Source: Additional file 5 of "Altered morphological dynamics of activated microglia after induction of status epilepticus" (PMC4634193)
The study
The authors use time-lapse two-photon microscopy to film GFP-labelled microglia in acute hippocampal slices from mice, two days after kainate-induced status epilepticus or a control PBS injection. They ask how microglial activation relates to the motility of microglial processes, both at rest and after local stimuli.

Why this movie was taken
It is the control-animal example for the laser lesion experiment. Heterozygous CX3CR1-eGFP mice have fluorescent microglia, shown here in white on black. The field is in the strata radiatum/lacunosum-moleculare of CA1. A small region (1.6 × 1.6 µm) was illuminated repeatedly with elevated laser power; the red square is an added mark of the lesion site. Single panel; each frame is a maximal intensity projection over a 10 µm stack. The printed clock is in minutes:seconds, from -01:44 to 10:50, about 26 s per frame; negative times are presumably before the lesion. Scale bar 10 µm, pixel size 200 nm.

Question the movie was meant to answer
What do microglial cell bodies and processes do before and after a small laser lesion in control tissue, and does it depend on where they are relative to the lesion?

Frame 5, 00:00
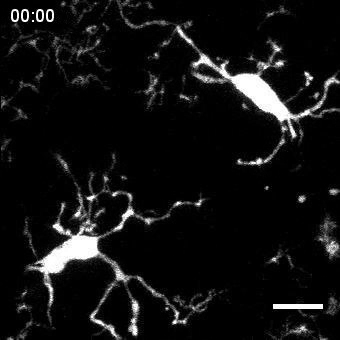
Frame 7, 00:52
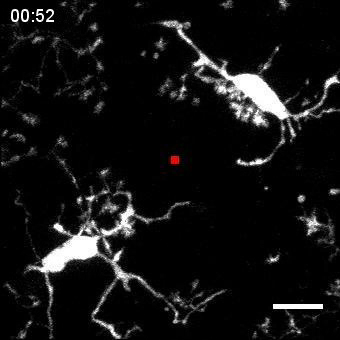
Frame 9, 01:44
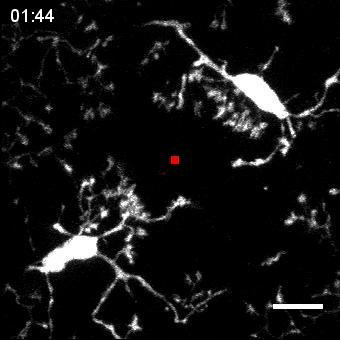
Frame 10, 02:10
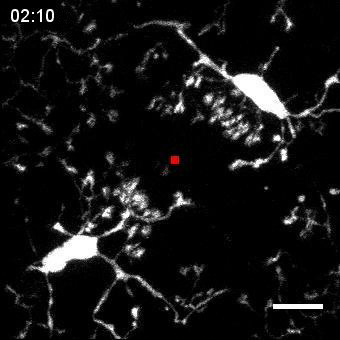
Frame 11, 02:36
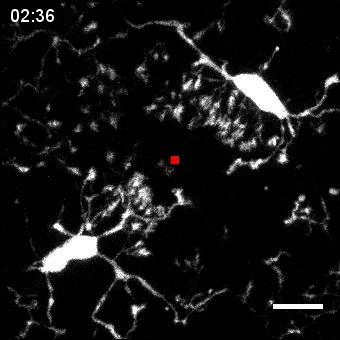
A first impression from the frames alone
A brief withdrawal of existing processes, including one facing the lesion, comes before the directed advance. Frames: between 00:00 and 00:26 several separate processes shorten together. The upper cell's distal trunk process loses about 10 µm and leaves a thickened stump, its opposite tuft shrinks to a spike, and a process under the lower cell's trunk becomes a stub. The process in the gap also shortens by about 2-4 µm although it faces the injury. The curved process and thick far-side branches hardly change, so the loss is not uniform. The gap process later turns lesionward and the distal trunk process regrows from about 02:10. Knowledge: P2Y12-guided growth explains attraction, and withdrawal of processes pointing away is a familiar part of polarisation. Inference: withdrawal on both sides fits a short cell-wide signal, such as a calcium rise or RhoA-driven contraction, or recycling of membrane into the new sprouts. A small focal shift when the lesion was made is the main rival.

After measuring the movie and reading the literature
Two microglia pull branches back after laser injury
In one film, between the last image before a tiny laser injury and the first one after it, each of two brain immune cells pulled in one long branch by about 7 to 10 micrometres while first sprouts were forming, and one of the two branches later grew back; whether the injury caused it is untested.

What could not be tested comes first. No other movie has a frame before its stimulus, there is no sham scan, and raw stacks and true time stamps are missing. So this is one event, in two cells, in one field.

Microglia constantly extend and retract branches and send processes to damage. The first reader saw several branches, including one facing the lesion, pulled in just before the advance. Part of this holds. Of eight branches I could trace, two shorten beyond baseline, one in each cell: the upper distal trunk by at least 9.9 um and a branch under the lower trunk by 7.4 um, against at most 3.8 um per frame for baseline tips. Both point away from the lesion. One more shortens within baseline, one elongates and four stay put. Only the trunk regrows, along its old track over minutes.

Lost area is 1278 px between these frames, against 77-379 px in single baseline pairs. It is not dimming or drift. Focus is unlikely: the stump gains 14.5 of the 20.1 units lost distally. But the balance is incomplete, total trunk signal goes on falling, and two static dots dim while two do not.

Two parts fail. The process facing the lesion only returns to its length in frames 1-2, which removes the ground for a signal acting on both sides of the cell. And sprouts are already visible in the same frame, so withdrawal is not shown to come first.

The main doubt is time. The lesion was made between these frames. Baseline intervals of two to four frames starting at frame 1 lose 833-894 px, and the paper's own control shows spontaneous retraction with a thick tip over several minutes. A hidden gap would make the event ordinary. Against a long gap, two peripheral regions changed about as over one normal frame, though a third changed more, and no baseline interval up to four frames reaches 1278 px.

The paper does not describe an early withdrawal; its laser figures plot elongation, velocity and range. The nearest paper opened reports away-facing processes retracting over about 20 min while others extend toward ATP. What is left as new is speed, and regrowth of one branch of two. Cause and mechanism, including calcium, RhoA and membrane recycling, are untested. A decisive test is continuous fast imaging through the lesion in a deeper stack, with sham scans.

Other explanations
1. Unrecorded time between frames 5 and 6, so ordinary retractions accumulated (~25%). For: the lesion was made there; baseline 1->3, 1->4 and 1->5 lose 894, 833 and 841 px; the paper's control territories reach about 12 um over up to 8 min and Fig 2A shows a thick retracted tip (text); upper-left network decorrelates more than one frame (0.62 vs 0.75-0.81 at lag 1 and 0.69 at lag 4). Against: right edge 0.88 (lag-1 0.70-0.89) and lower left 0.86 (lag-1 0.85-0.95, lag-2 0.74-0.90) fit about one interval; no baseline lag reaches 1278 px; lesion itself is 20-50 scans of a 1.6 um square.
2. Chance cluster of baseline retractions (~8%). For: only four baseline pairs, one with 379 px. Against: tip losses of >=9.9 and 7.4 um vs a baseline maximum traced of 3.8 um per frame.
3. Focal shift (~7%). For: several branches vanish at once in a 10 um MIP; two dots dim (integrated 1.8 -> 1.6 and 4.3 -> 2.9; the second had touched a branch). Against: two other dots are stable (7.2 -> 7.3, 7.2 -> 7.6), stump gains, gradual regrowth. Raw stacks are unavailable.
4. Direct photodamage or mechanical recoil as trigger: not excluded; no common displacement.

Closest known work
Nearest: PMC13296839 (opened, passages), Glia 2026. Brain slices; toward an ATP pipette or fluorescent Abeta, near processes extend while away-facing ones retract into the cell body; they link shape change to membrane redistribution. Same: away-facing withdrawal with directed growth. Left as new: loss within one nominal 26 s frame after a laser lesion, a thick stump, and regrowth of 1 of 2 branches; theirs is over 20-45 min and I read of no regrowth there.
PMC5783715 (opened, passages): THIK-1 block retracts processes while chemotaxis persists; no early lesion withdrawal in passages read.
PMC4424843 (opened, passages): microglial calcium after focal laser injury; no withdrawal in passages read.
PMC4634193 (source, opened): ordinary retraction, Fig 2A.
Abstract only: PMC7798195, PMC12993954.

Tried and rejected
Dimming and xy drift rejected as causes. Strict loss count repeated with lateral tolerance and at lags 1-4. Path tracing with a loose mask failed for some branches and was repeated; the thick flank trace stayed unreliable and is left out of the 8, as is the short lower-right trace of the upper cell. Reoccupation of the lower branch's space is not regrowth. Dropped from my first version: 'stump drains as the branch regrows' as a mass balance, because the totals do not balance. 'Stump means lesion response' dropped because Fig 2A shows one spontaneously. Searches for an early collapse before chemotaxis found nothing nearer than PMC13296839.

